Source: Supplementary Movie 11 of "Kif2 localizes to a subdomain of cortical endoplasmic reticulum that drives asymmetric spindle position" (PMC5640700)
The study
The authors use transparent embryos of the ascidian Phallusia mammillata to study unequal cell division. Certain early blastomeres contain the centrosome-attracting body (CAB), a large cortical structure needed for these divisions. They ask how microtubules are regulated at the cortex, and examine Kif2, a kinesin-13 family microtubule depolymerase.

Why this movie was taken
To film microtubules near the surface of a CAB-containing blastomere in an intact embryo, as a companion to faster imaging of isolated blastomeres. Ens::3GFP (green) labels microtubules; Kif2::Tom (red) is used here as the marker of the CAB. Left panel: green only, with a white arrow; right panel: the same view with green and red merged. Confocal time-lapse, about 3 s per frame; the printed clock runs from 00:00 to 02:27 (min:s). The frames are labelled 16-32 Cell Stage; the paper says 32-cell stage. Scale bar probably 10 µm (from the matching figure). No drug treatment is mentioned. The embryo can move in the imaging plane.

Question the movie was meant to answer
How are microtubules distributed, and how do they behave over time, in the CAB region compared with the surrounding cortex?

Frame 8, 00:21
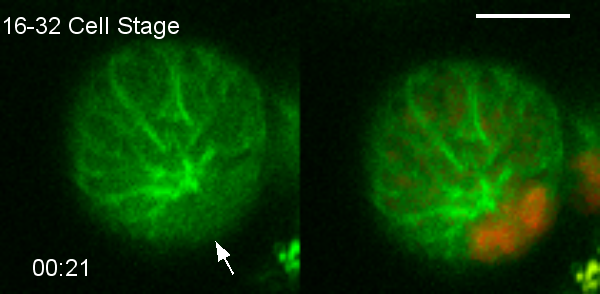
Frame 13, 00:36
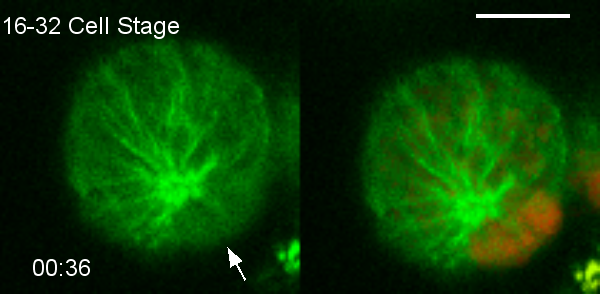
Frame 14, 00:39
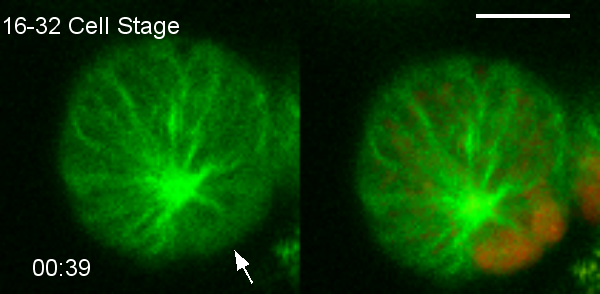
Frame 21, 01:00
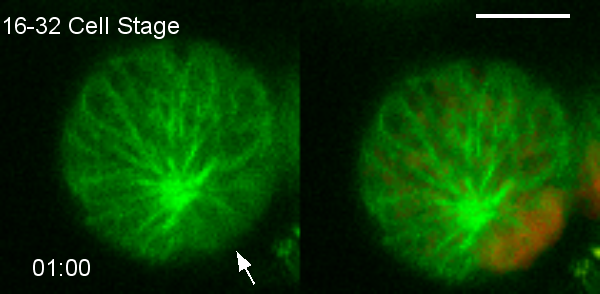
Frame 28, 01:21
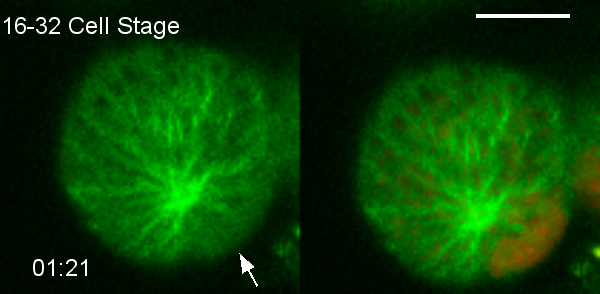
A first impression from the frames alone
A short thick rod of constant position with an abrupt outer end, and a thin distal track that appears offset from it. Seen: the thick base clears by about 00:15 and keeps a similar direction and length for most of the movie. Often it ends bluntly, and the thin distal track starts after a gap or at a different angle (offset and steeper about 01:06-01:18, shallower again 01:27-01:57). In the shallow section of 02:06-02:09 the hub is dim but the outer part of the rod remains as a bright isolated segment. Inference: the rod climbs from the deeper hub to the cortex, so its tip may be a lasting cortical attachment beside the CAB, with distal microtubules being different filaments. This refines the notes' single bundle with a variable end. A cortical link beside the CAB, not inside it, could help hold the centrosome there.

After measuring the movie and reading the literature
Blunt microtubule rod follows the optical section
In the one cell filmed, a thick bundle of microtubules beside the centrosome-attracting body really is there, but its blunt end and bend largely come and go as the imaged slice changes, so the movie gives no good evidence that the bundle is attached to the cell surface.

What the claim needs most cannot be tested here: this file has no z-stack, no membrane marker and no cutting of the rod. All that follows concerns 1 cell in 1 movie.

Early ascidian embryos place the centrosome of the germ-line blastomere close to the CAB, a cortical body rich in the microtubule depolymerase Kif2. The first reader saw a short thick rod beside the CAB and proposed that its tip is a lasting cortical attachment.

The rod is seen. A bright ray leaves the hub on the neighbour-facing side through frames 6-45. It ends bluntly in frames 6-13 and 20-27, and a thin distal track lies beyond it from about frame 14. In frames 43-44 the hub centre dims by about a third while the outer segment stays bright.

Its geometry is not constant. Angle goes 50, 28, 43, 32 and 48 degrees over five epochs, and the gap beyond the tip changes too. Both broadly follow section area (rho -0.80 and +0.68): larger sections give a shallower, more continuous ray. Evidence against: frame-to-frame differences show no correlation (p=0.29), the order has one inversion for angle and two for gap, frames 40-45 are small but nearly continuous, and the tracker sits on the hub shoulder in frames 28-39. The rod also has the steepest drop and strongest area dependence of six sectors, so it is not wholly typical. The paper says the embryo moves in the imaging plane and many z sections were taken.

The offset is weaker than described. In frame 24 tip and track meet within a few pixels, as a kink, and one band moves smoothly at the tip column. A second, fainter ray below is separate from about frame 34. Blunt gaps are not unique: 16 of 40 frames here, 35 of 40 in another sector, 1 to 10 in the rest. In small sections the hub opens into pieces, which I infer is a cone of rays cut away from its apex.

By eye, 2 of 2 whole-embryo movies (3 and 4) show this centrosome sending many bundles towards the midline and anterior. Neither tests a blunt rod. Fig. 5c shows the rod without comment; Supplementary Information was not opened.

I conclude, as inference, that an ordinary astral bundle tilts and bends through a shifting section (about 60%). Overlapping fibres are next (20%); cortical attachment is about 7%. The ordinary reading would fall if a z-stack showed the tip ending at the plasma membrane and cutting the rod made the hub recoil.

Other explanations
1. Overlapping fibres: a short thick bundle plus separate long microtubules beneath: about 20%. For: sharp fall in brightness and change of angle at the tip; a second distal ray resolved in about frames 34-46; steepest drop of six sectors. Against: no two coexisting peaks at the tip in the switching frames. No cortical attachment needed. 
2. Lasting cortical attachment at the tip (first reader): about 7%. For: a bright ray for about 2 min, tip 1-3 µm outside the CAB edge, outer piece bright while the hub dims in frames 43-44, which fits a rod climbing away from the hub. Against: no membrane marker or z; the band at x=212 moves about 20 px (2 µm) in y, about half of it with cell drift; the tip lies several µm inside the section outline. Climbing does not show that it reaches the cortex. 
3. Perinuclear bundle: about 6%. For: in Movie 3 (frames 102-114) thick blunt bands flank the nucleus in CAB blastomeres. Against: no clear dark nucleus borders the rod in Movie 11. 
4. Real swinging or growth/shrinkage in a fixed plane: about 7%. For: lack of frame-to-frame correlation with area and the inversions. Against: broad agreement with section size; simultaneous change of hub and other rays. 
Splicing: the largest frame difference is at frames 13-14 (11.6 against about 6-9 elsewhere), a jump in view that cannot be told apart from a shift of plane. Saturation affects the hub; the rod box peak is at most 231 in frames 38-48.

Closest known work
Nearest opened: PMC5640700, the same movie, and its Movies 3 and 4 with many bundles from the CAB-side centrosome fanning to the midline/anterior. Left as new: only the unmarked short rod and its changing look in one cell. 
PMC4978527 (passages opened): in ascidian epidermis a membrane invagination under tension links posterior membrane and centriole; same idea of a physical link, tested by laser ablation, but a membrane tube, later stage and other lineage. 
PMC8691831 (passages opened): CAB and aster pulling at the 4-cell stage, invaginations at the CAB; no rod beside it in the passages read. 
PMC5830320, PMC5927453 (passages opened): CAB biology; no such bundle in the passages read. 
PMC2924899 (listing only): invaginations mark cortical pulling sites in C. elegans. 
From memory, not opened: Hibino 1998 and Nishikata 1999, which I recall reporting a microtubule bundle between centrosome/nucleus and the CAB; an unchecked lead.

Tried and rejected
Edge softness as a measure of surface tilt: too noisy to place the tip in depth. Automatic tip finding: good in blunt epochs, on the hub shoulder in frames 28-39; the fixed-column peak tracks do not depend on it. Polar kymographs about a fixed point: shift with the hub, so local segment angles were used. Movie 10 averages: a fibre near the notch between the two CABs fades with time; isolated cells, cortical plane, no centrosome in view, so not counted. Movie 12 is a low-resolution nocodazole control. Literature searches for a CAB-side cortical bundle found no closer openly readable case.

